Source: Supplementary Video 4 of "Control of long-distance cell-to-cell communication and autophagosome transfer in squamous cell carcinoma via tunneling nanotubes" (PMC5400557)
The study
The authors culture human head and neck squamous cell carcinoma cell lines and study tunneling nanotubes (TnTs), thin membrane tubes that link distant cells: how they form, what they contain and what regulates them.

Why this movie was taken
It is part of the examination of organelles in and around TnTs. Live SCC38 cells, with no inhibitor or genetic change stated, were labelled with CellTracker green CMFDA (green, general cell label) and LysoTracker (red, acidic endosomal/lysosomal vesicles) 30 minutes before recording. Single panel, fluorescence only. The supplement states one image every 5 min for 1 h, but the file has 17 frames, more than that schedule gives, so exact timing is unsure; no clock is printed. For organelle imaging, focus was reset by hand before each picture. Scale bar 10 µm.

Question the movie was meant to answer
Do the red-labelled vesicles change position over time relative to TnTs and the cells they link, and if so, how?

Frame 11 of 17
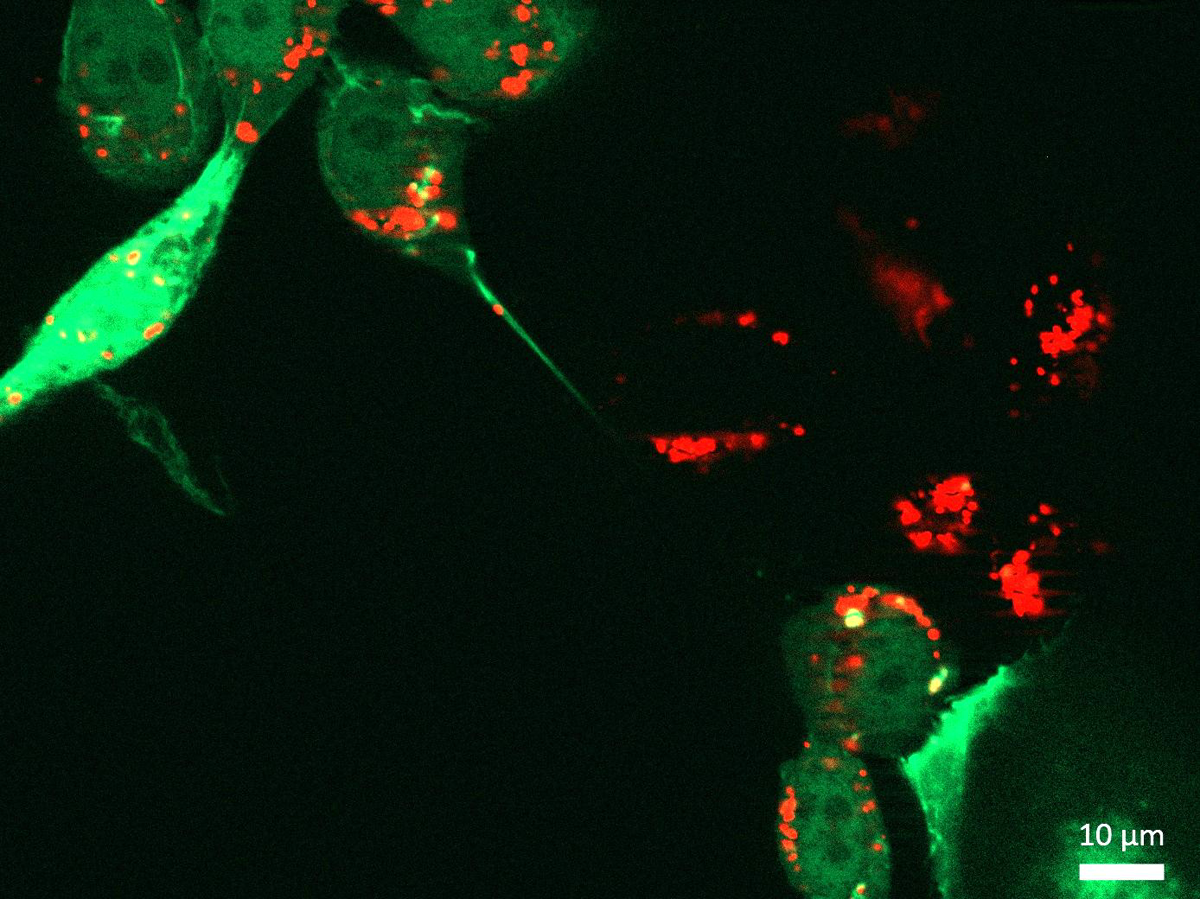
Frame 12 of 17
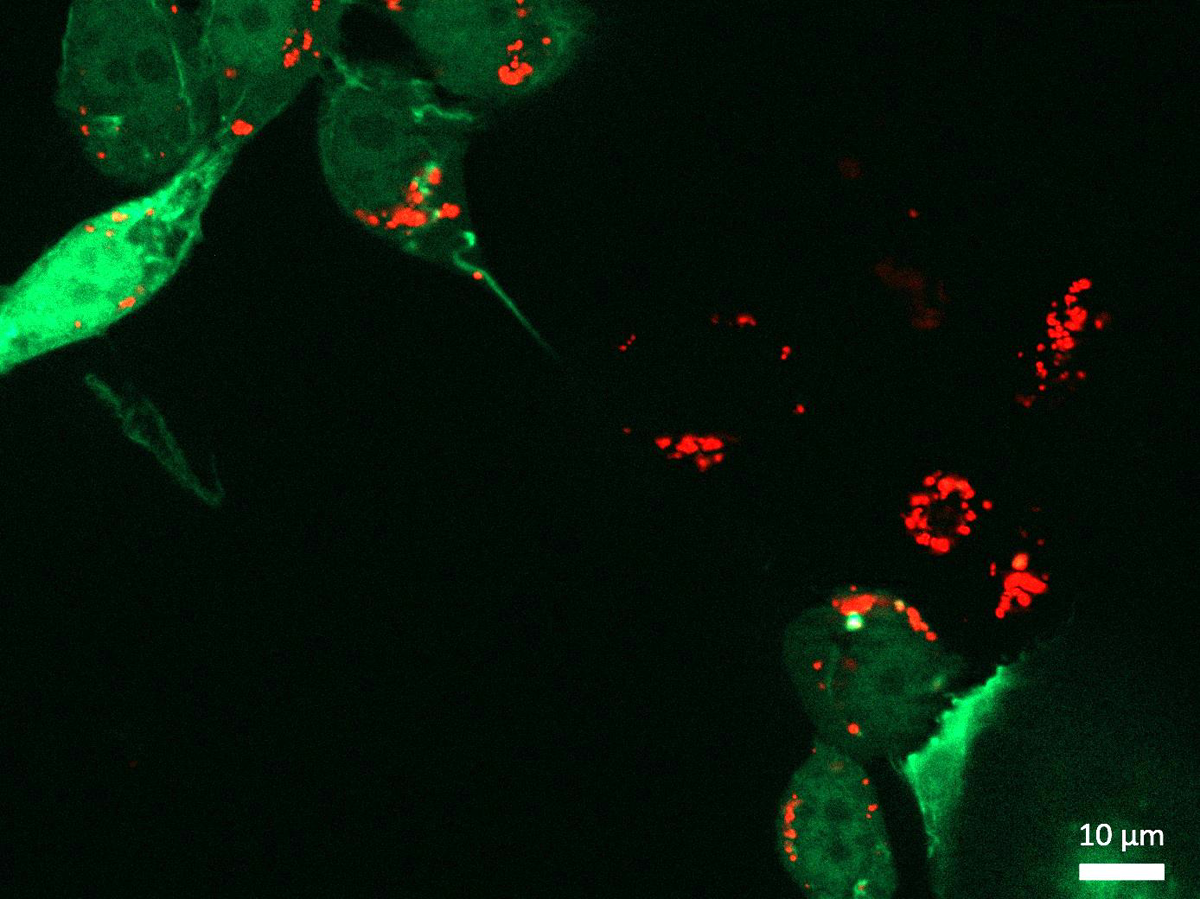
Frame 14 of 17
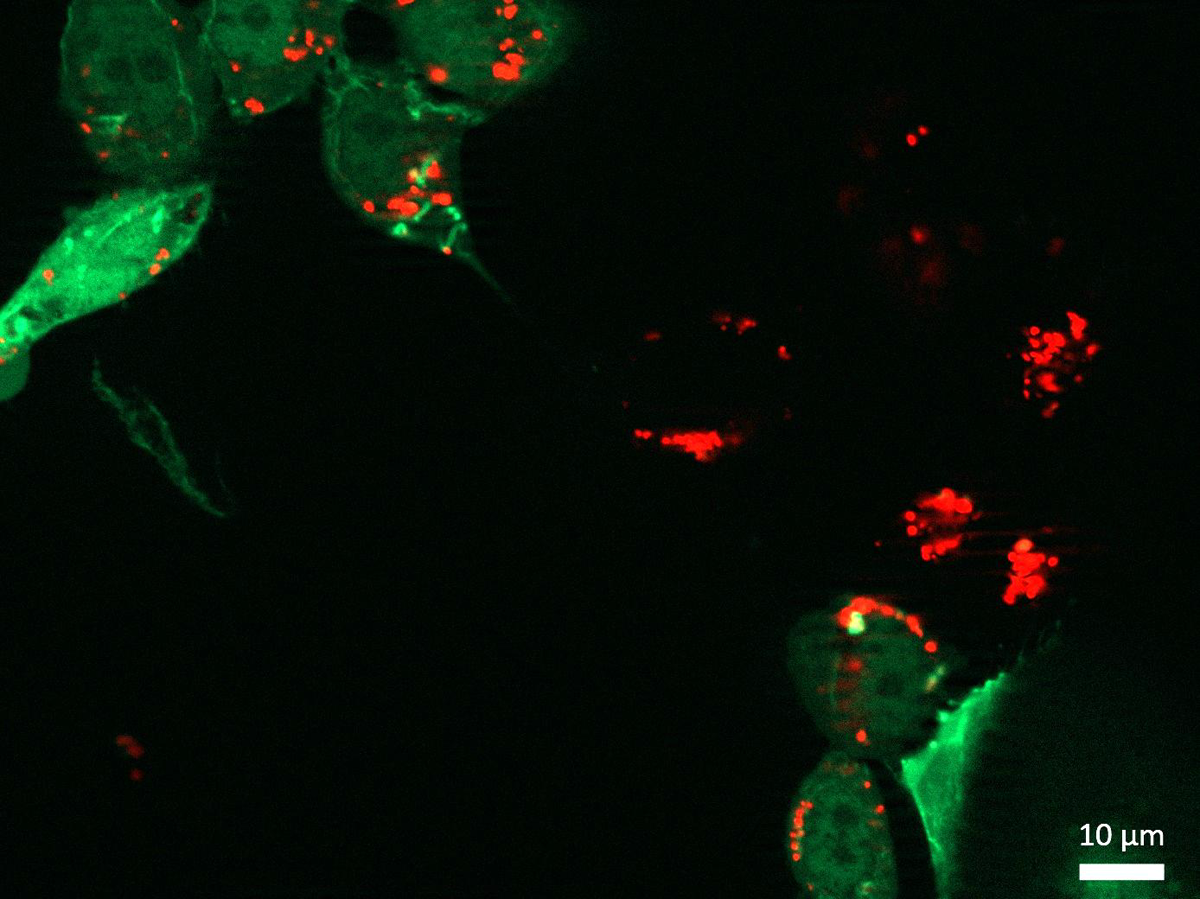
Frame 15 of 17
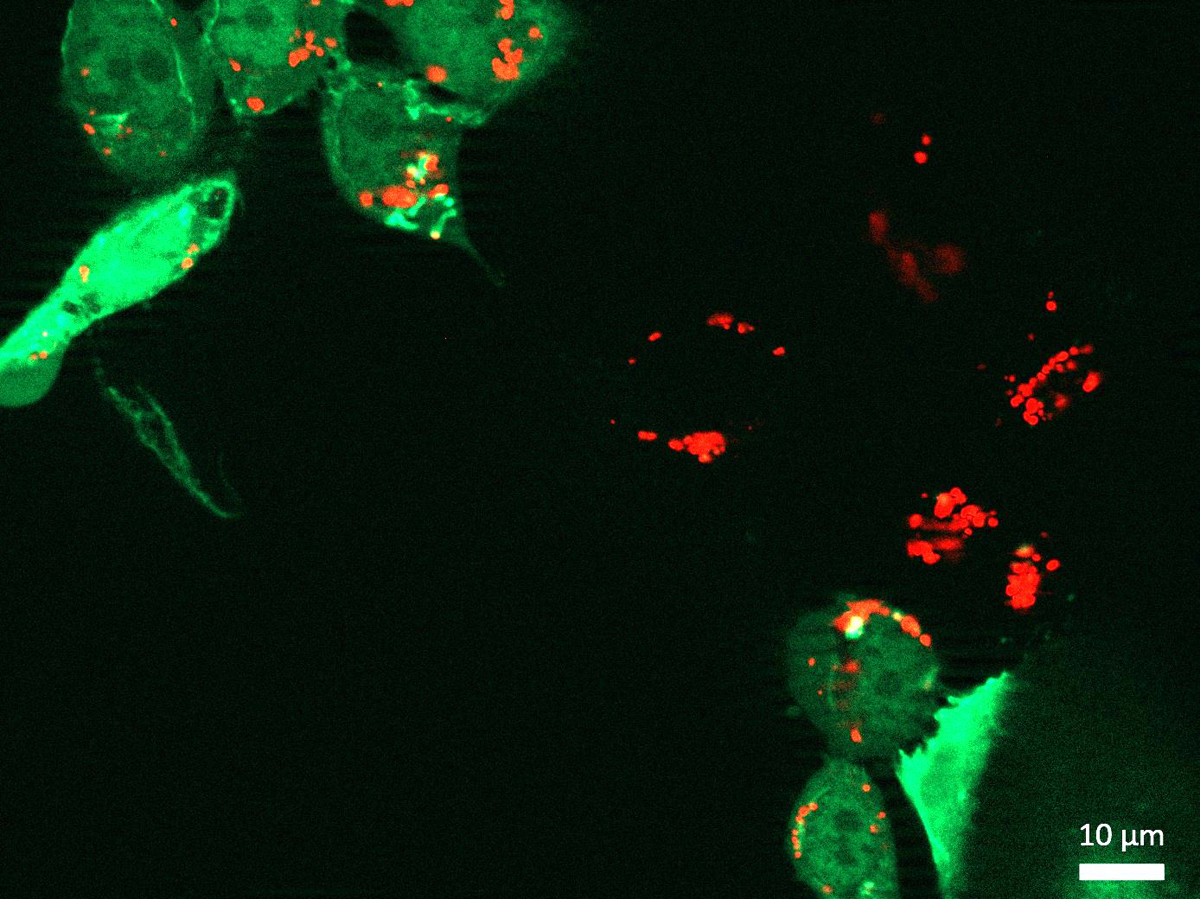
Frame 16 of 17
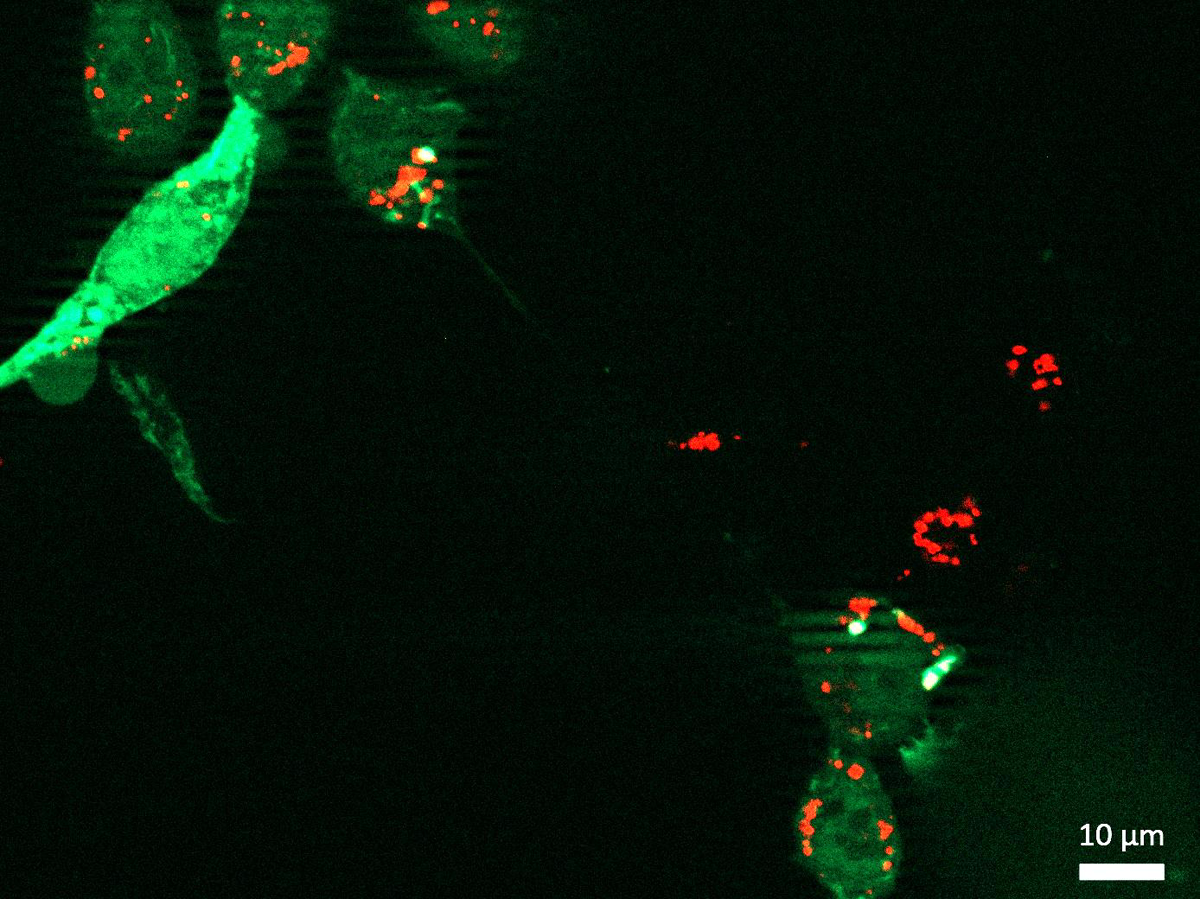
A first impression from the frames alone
Tube-derived material buckles, folds and piles up as rods where it enters the cell. Seen: the straight bright strand first gains a knob (11), then an S-bend (12), then a hairpin (13), and then short bright rods lie inside the margin with the vesicle at one tip (14-16). Known: actin cores of filopodia can be pulled back, rotate and buckle. Inference: a fairly stiff core or whole membrane process is being hauled in faster than the cell can take it apart. Free-flowing cytosol would be expected to disperse rather than keep a folded, rod-like shape. This favours a reeled-in solid structure over fluid flow.

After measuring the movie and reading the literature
Cell-linking tube folds as it is reeled in
In one tube linking two cancer cells, the strand slides into one cell together with a vesicle, and at the cell margin it bends into a zigzag that stays as a short rod, so this vesicle looks carried by the moving strand more than travelling along a still tube.

What could not be tested comes first: this is one tube, with no actin, microtubule or membrane marker, in one plane refocused by hand. The motor, stiffness and composition of the strand are therefore untested, and none of the 5 other movies can repeat the event.

The folding itself is there, 1 of 1. In frame 10 the bright strand runs straight to the upper cell's margin. In 11 its inner end carries a knob; in 12 it makes an S; in 13 it is a zigzag with the red lysosome at a corner; in 14-16 a rod of about 3.8 um lies in the margin with the lysosome at its tip. The zigzag joins the straight tail without a gap, and about 6 um of strand is packed into 3 um. It is not something that merely came into focus.

Does the strand itself move? With the lysosome masked, the strand's uneven brightness between lysosome and upper cell shifts by the lysosome's displacement in 5 of 5 frame pairs in frames 1-6 (mean r 0.72 against -0.06 at no shift). Beyond the lysosome it does so in 3 of 4 pairs in frames 7-11 (0.62 against 0.11). The far side in frames 1-6 is not established (0.29, p 0.05), and the near side in 7-11 also matches at no shift (0.56), so it says little. Together this favours a strand carrying the lysosome inward over a lysosome walking on a still tube.

Three measurements count against a simple rigid strand or whole-tube recoil. The knob-to-lysosome path falls from 7.6 to 5.8 um. The visible far end lags the lysosome in frames 7-11. And some bright bodies at the root have no seen origin in the tube, while the lower cell has similar ones. Whether the tube had snapped is undecided.

The paper uses this movie in Figure 5B as lysosome migration at 8 nm/s. What I read there mentions no folding or moving strand, and its last panel looks earlier than the fold (by eye). Its stains show actin, tubulin and cytokeratin in such tubes, so the first reader's actin core is a guess.

The nearest paper opened, PMC9068697, shows actin bundles kinking and collapsing at the base of growth-cone filopodia; rearward flow with buckling is known too. What remains new is one case in a cell-linking tube, with a lysosome moving along with the folding strand. In video 6 the tube stays taut and dot spacing seems to change (by eye), so I claim this tube only.

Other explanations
(a) Rods already in the cell that came into focus: about 10% for the S/zigzag/rod, because of its continuity in frames 11-13; about 50% for the other bodies (blob near x405,y235; perinuclear zigzag already there at frame 7, after a focus jump). The lower cell has similar green bodies beside lysosomes, so such bodies need not come from a tube. (b) Fluid cytosol draining in: about 5%; folds and rod persist and the pattern is kept. (c) Whole tube with membrane recoiling after release, as the way of hauling: about 40%, compatible with the main explanation. For: visible tail shortens in frames 12-15. Against: in 1-6 the tube still appears to reach the lower cell; visible end lags the vesicle in 7-11; frame 16, another plane, shows a longer faint tail. Severed or not cannot be told. (d) Focus or display artefact for the fold: under 5%; by eye nuclei and margin keep their plane in 7-14. (e) Lysosome walking along a still tube: about 15-20% as main cause; against it a check, but an added slow motion of its own (under about 0.4 um/frame) is not excluded. (f) Twist-driven buckling: untestable in 2D.

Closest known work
Nearest: PMC9068697 (opened, passages): growth-cone filopodia whose actin bundles kink, wave and collapse at the cofilin-rich base, attributed to myosin II. Same: a bundle bends at its root. Differs: micron-scale filopodia, labelled actin, no carried lysosome, not a cell-linking tube. PMC8960877 (opened, passages): filopodia and pulled tethers; actin shaft flows rearward, twists, buckles, and carries a bead at 150 +/- 131 nm/s. Differs: buckling along the protrusion, faster. PMC9635824 (opened, passages): microtubule array flows to the soma in young neurites at 0.53 um/min, dynein-driven; no folding in passages read. PMC13578904, PMC10711657: abstracts only. Left as new: one case, in a tunneling-nanotube-type tube, where the strand and a lysosome slide together and the strand folds into a lasting rod at the cell margin. I found no paper showing that, in the searches made.

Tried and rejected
Distal visible end as retraction marker: it lags the vesicle, 7.7 to 14.5 um apart in frames 7-11; counted against whole-tube recoil. Knob-to-vesicle length (7.6 then 5.8 um): not conserved; counted against simple rigidity. First two pattern correlations: could be biased by vesicle glow or by windows moving with the vesicle; replaced by a check. In a check the distal side in frames 1-6 matched the vesicle shift poorly (0.21, 0.24, -0.12, 0.63, 0.18). Bumps near 52 um as a fixed membrane mark: may be debris. Intensities in frames 15-17: saturation, refocus, compression bands. Dot spacing in video 6 was not measured.

